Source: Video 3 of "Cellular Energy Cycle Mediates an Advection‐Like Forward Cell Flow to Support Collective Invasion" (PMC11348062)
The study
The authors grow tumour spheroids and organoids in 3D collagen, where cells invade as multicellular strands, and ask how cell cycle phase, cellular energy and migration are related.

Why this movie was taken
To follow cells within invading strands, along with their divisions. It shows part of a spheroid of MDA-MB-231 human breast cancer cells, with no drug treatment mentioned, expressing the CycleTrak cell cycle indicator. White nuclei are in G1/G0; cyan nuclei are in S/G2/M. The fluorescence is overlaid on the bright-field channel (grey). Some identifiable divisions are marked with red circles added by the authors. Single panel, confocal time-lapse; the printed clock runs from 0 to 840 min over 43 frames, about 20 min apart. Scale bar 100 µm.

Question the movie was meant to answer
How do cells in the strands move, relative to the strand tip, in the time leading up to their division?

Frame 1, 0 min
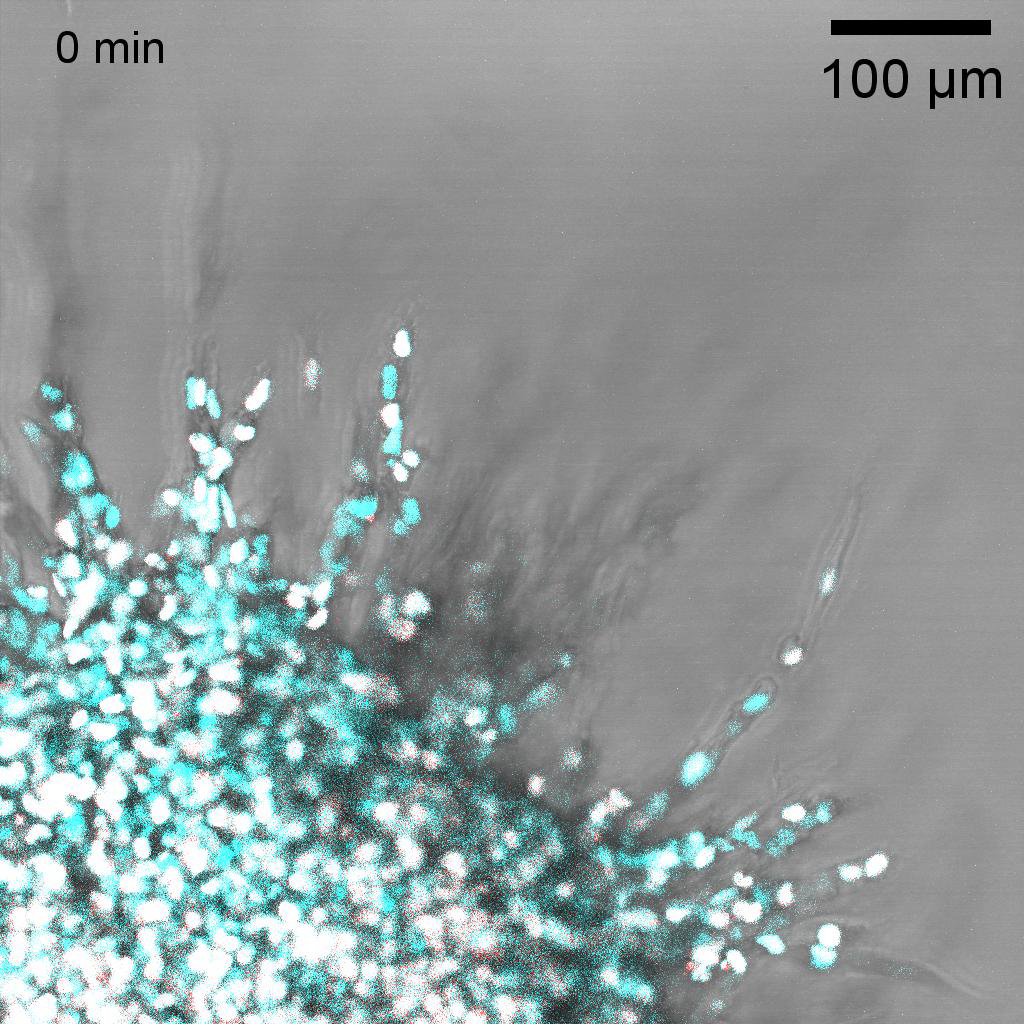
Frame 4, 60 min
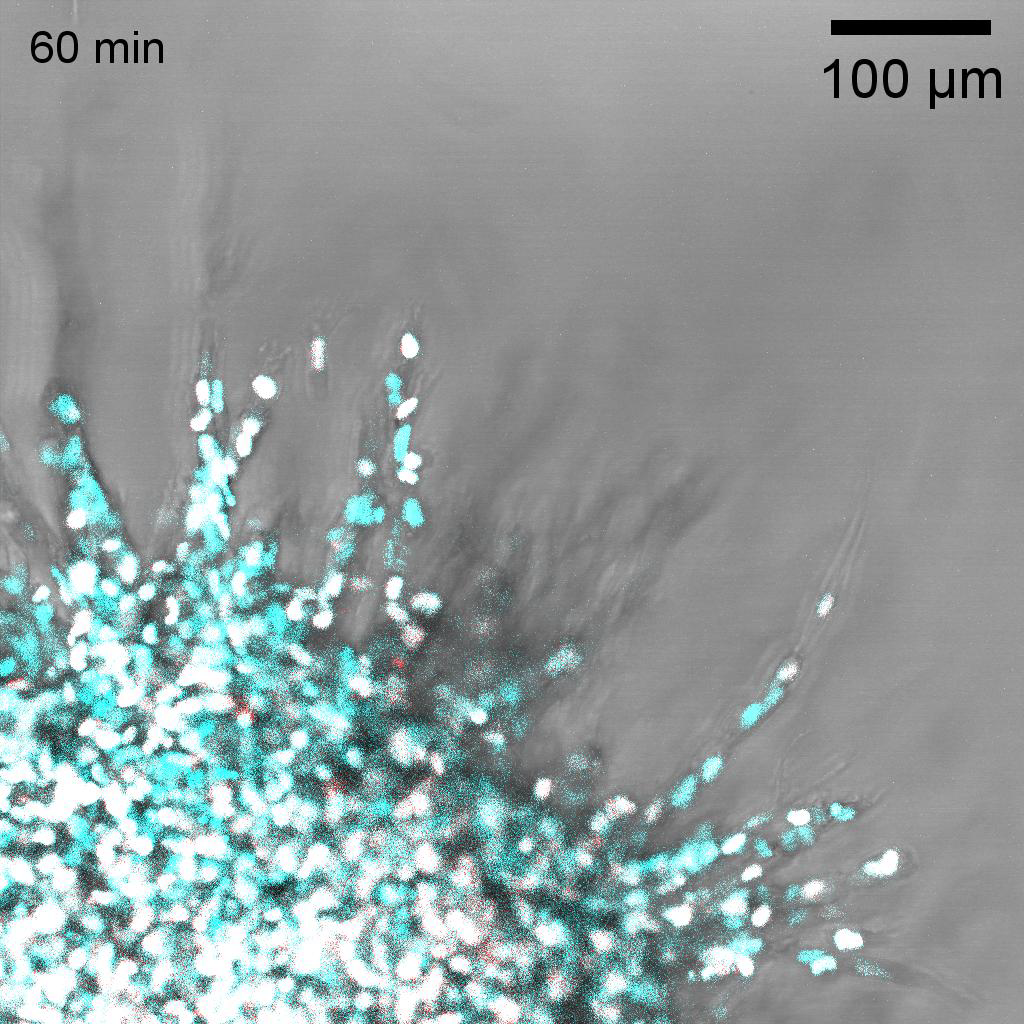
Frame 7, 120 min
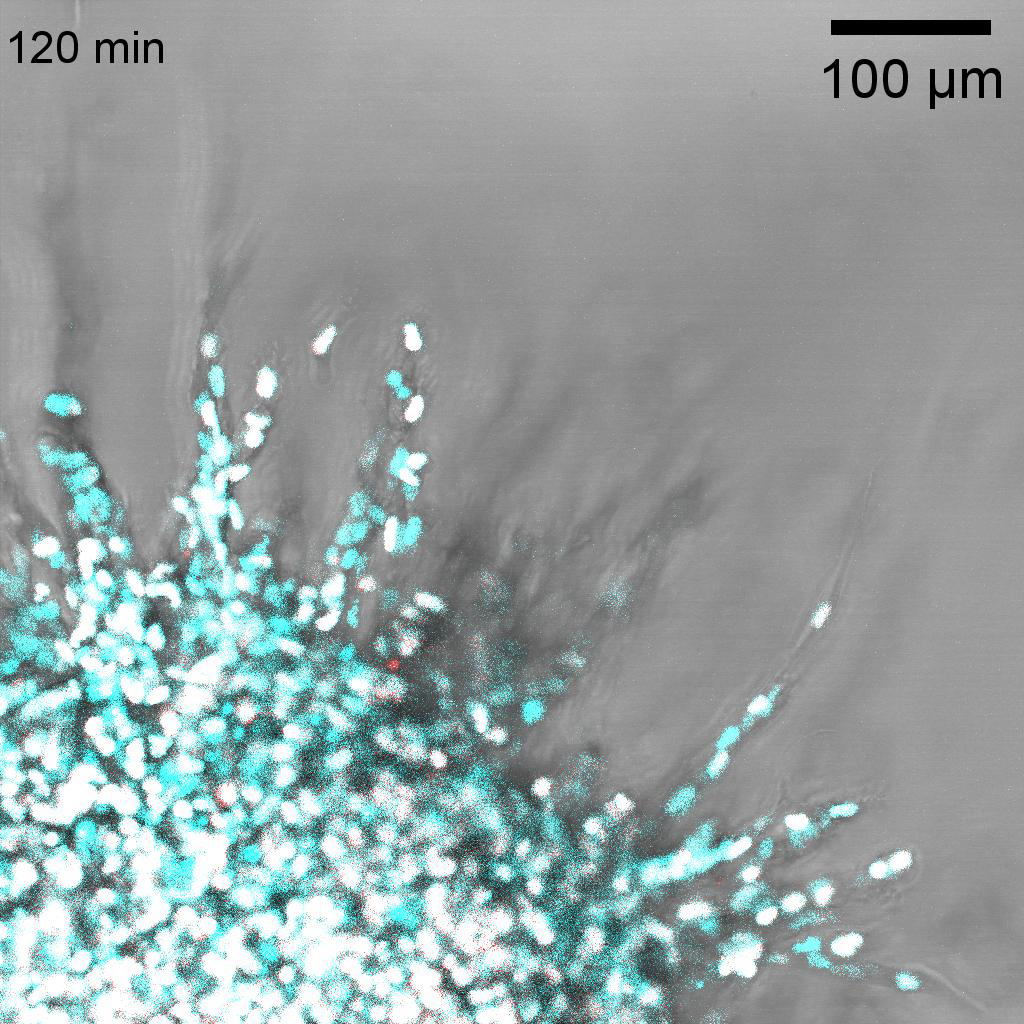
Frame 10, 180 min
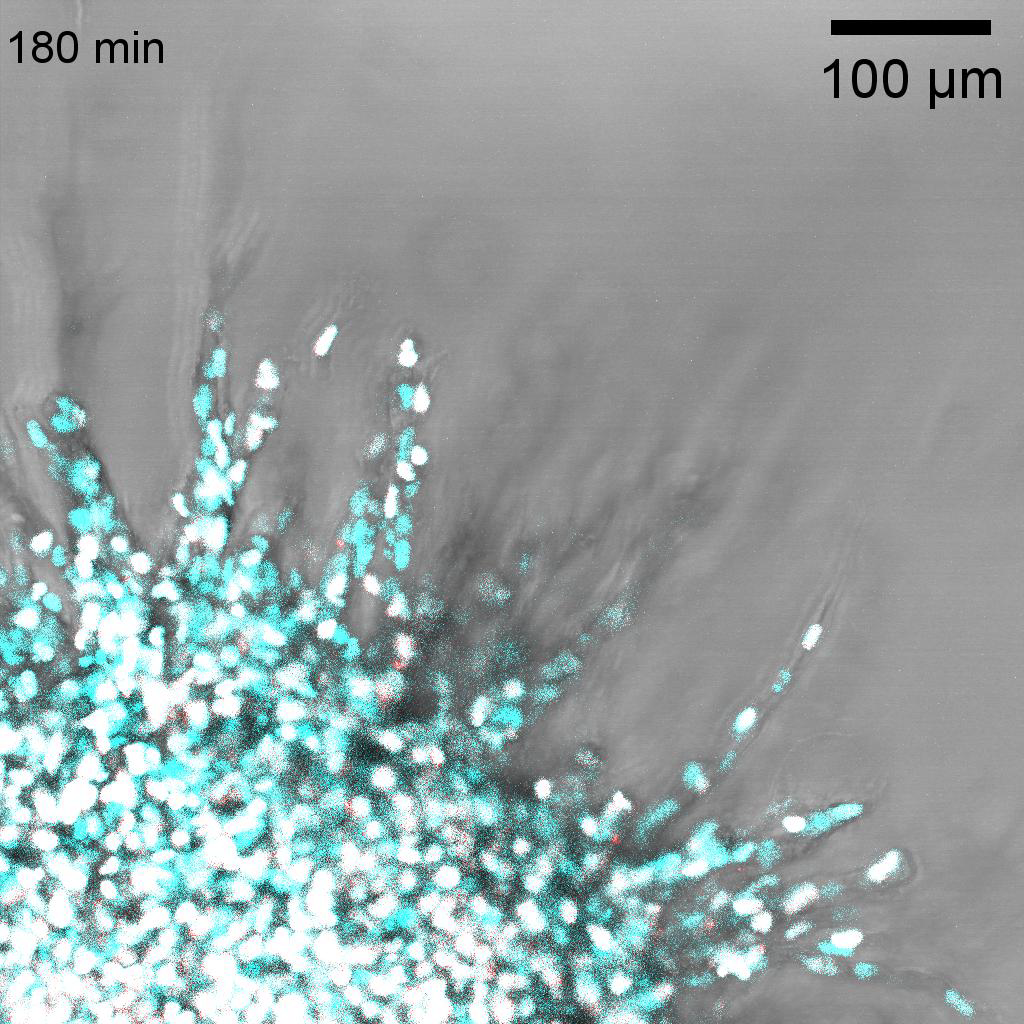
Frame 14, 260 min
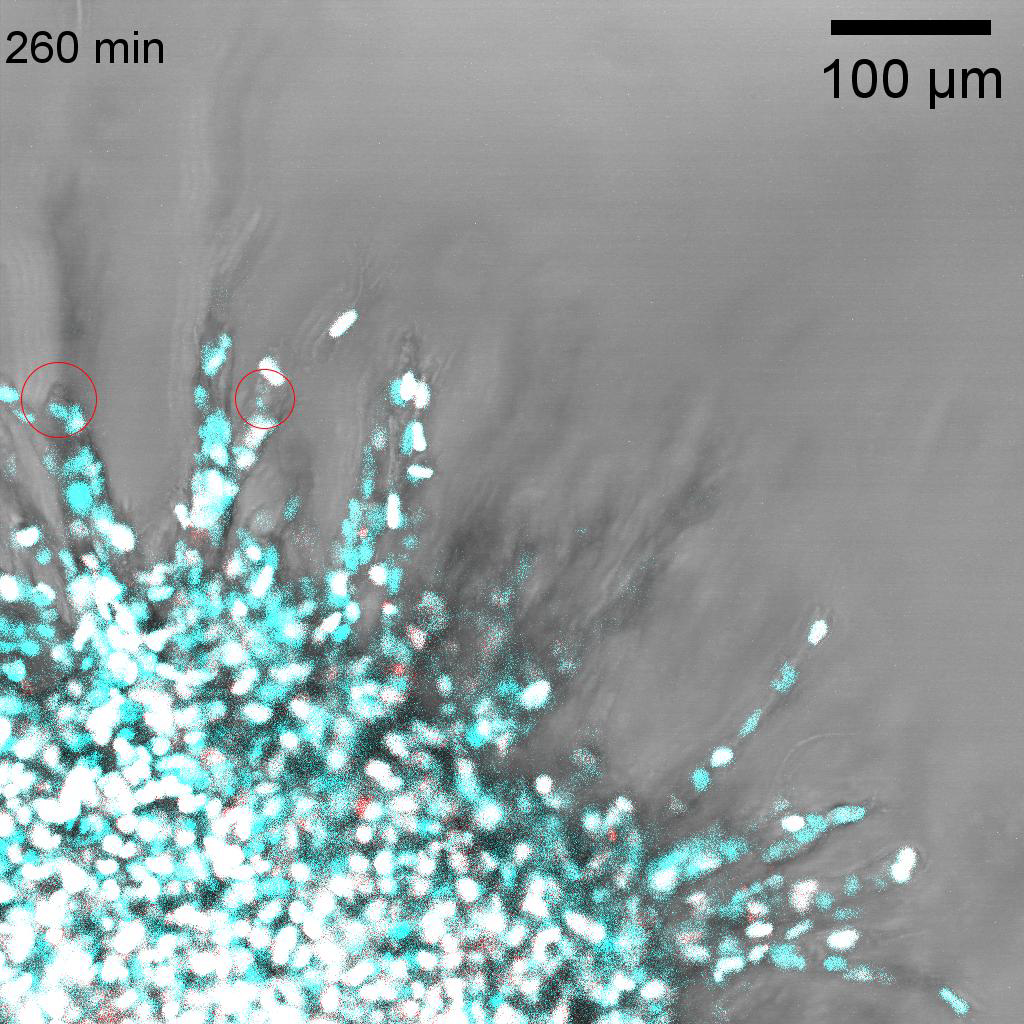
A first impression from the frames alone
Successive leaders of both phases stop at nearly the same place, as if the track has a fixed nuclear barrier. Seen: the front nucleus starts at a given position, falls back (about 180 and 320 min), and later advances near 420-460, 560, 620, 660 and 780-840 min each end within roughly 10-20 µm of that starting point. Different nuclei, G1/G0 and S/G2/M, appear to make these advances. A thin process or track often reaches well beyond the stopping point. The notes report a stalled front but not this repeated ceiling. Inference: protrusions may pass a narrow or dense stretch of collagen that nuclei do not, so the matrix rather than cell phase or fatigue would cap the strand, and queueing behind the barrier would promote leader exchange. The adjacent strand gains about 95 µm meanwhile, so a whole-field limit is unlikely.

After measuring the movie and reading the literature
Successive leader cells stop at one place
In one thin strand of invading breast cancer cells, the front cell turned back six times in 14 hours within 7 micrometres of the same place, with at least four different cells in the lead, but whether the surrounding collagen, the nucleus or simply the end of the strand sets that limit is untested.

What cannot be settled comes first: collagen was not imaged, nothing was perturbed, and the pattern was not clearly repeated elsewhere (0 of 3 other movies opened). The cause of the stop is therefore untested.

What is seen is solid for one strand. Its leading nucleus starts at 164 µm along the strand, falls back, and then turns at 157, 152, 153, 159, 158 and 159 µm: 6 of 6 later turning points within 7 µm. The retreats scatter from 101 to 141 µm. Drift correction does not change this. Simulated fronts rarely give such a tight limit (nominal P 0.001-0.026), though the strand was chosen because it looked that way. At least four leaders, white (G1/G0) and cyan (S/G2/M), take part, so the limit does not follow one cell cycle phase.

The nuclear barrier is undecided. Early on, the process runs 50-99 µm beyond the nucleus, and still 32 µm at the second turning point. From frame 28 the tip lies on average 13 µm ahead and moves with the nucleus (r=0.72). At 3 of the 6 turning points nucleus and tip stop within 3-8 µm of each other, so the whole strand end stops. Against my preferred reading, the nuclear limit stayed fixed while the farthest tip fell from about 235 to 170 µm. Nuclei near the limit were slightly narrower (7.0 against 7.8 µm) but also shorter, with an unchanged aspect ratio, and the process beyond the stop measured roughly 3-12 µm, no clear excess over a nucleus. These measurements are coarse; they neither show nor exclude a constriction.

Other strands give a mixed picture. A Video 2 strand plateaus, but its three peaks are no tighter than its troughs. A Video 4 strand tip stays within about 26 µm of its start, with an unlabelled leader. In the main movie two of four other strands keep gaining ground, so there is no field-wide limit.

The source paper partly shows this. Figure 4a appears to be the same strand, frames 32-40, and its unaligned images contain three of the six turning points. The paper uses them to show a cell approaching the tip before division, measures positions relative to the tip, and in the passages read does not mention a shared stopping place. It does propose an energy barrier near the tip. Nuclear hindrance in small collagen pores is known in single cells.

Best reading: a stalled strand end that successive leaders refill but do not extend (about 50%); a nuclear barrier about 28%. Imaging collagen at the site, or widening the track, would decide.

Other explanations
1) A stretch of matrix that stops nuclei but lets protrusions through (about 28%). For: fixed limit across leaders, long early processes beyond it, slightly narrower nuclei there. The edge-to-edge width of the process beyond the stop (170-190 µm) was about 5-12 µm in frames 1-12 and about 3-9 µm in frames 21-22, similar to or less than the 7-8 µm nucleus. My earlier reading that it was wide enough is withdrawn; the detector is noisy (0-23 µm), and a process is thin in any case. Against: no elongation; later tips stop there too (3 of 6 peaks).
2) Tether or contractility setting a maximum reach (about 10%). For: the first two white nuclei retreat together in frames 1-9. Against: later followers move independently.
3) Chance or selection (about 10%). Nominal P 0.001-0.026, post hoc, one strand, no clear repeat elsewhere.
4) Drift, focus, or exit from the imaged depth (about 2%). Measured drift is small and nuclei stay bright; exit in z is untested.
5) Energy depletion or cell cycle may time the exchanges (ATP not measured here) but does not alone predict one shared place.

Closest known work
PMC11348062 (source, opened): same strand in Fig 4a, leader exchange, slowing near the tip, a proposed energy barrier; leaves out the shared stopping place in the lab frame. PMC6627020 (opened, passages): Fucci HT1080 single cells in collagen, nucleus as obstacle in small pores, stiffer G1 nuclei, speed oscillations; differs in being single cells, without successive leaders stopping at one site. PMC12410839 (opened, passages): strands in microchannels and cell dissociation; no repeated stop. PMC6015082 and PMC9998089 (abstracts only): pore size and nuclear stiffness; proteolysis and strand width. Left as new: only that, in one strand, six turning points of at least four leaders coincide. The lab's earlier leader-energy paper was not found.

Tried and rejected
Drift windows over blank matrix ahead and below were unstable; fan and gap windows were used. The masked fibre window returned zero for all frames and is uninformative; unmasked it gave up to 16 px. Automatic tip detection misses faint early processes, so tips were read by eye. First shape measurement failed on saturated nuclei; the repeat excludes merged objects, has repeated frames of the same nuclei and depends on threshold. Process width is noisy. The thick-strand tracker can switch between cells. My first report's claims of a partial repeat in 2 of 3 movies, and of no narrowing, were too strong and are withdrawn.

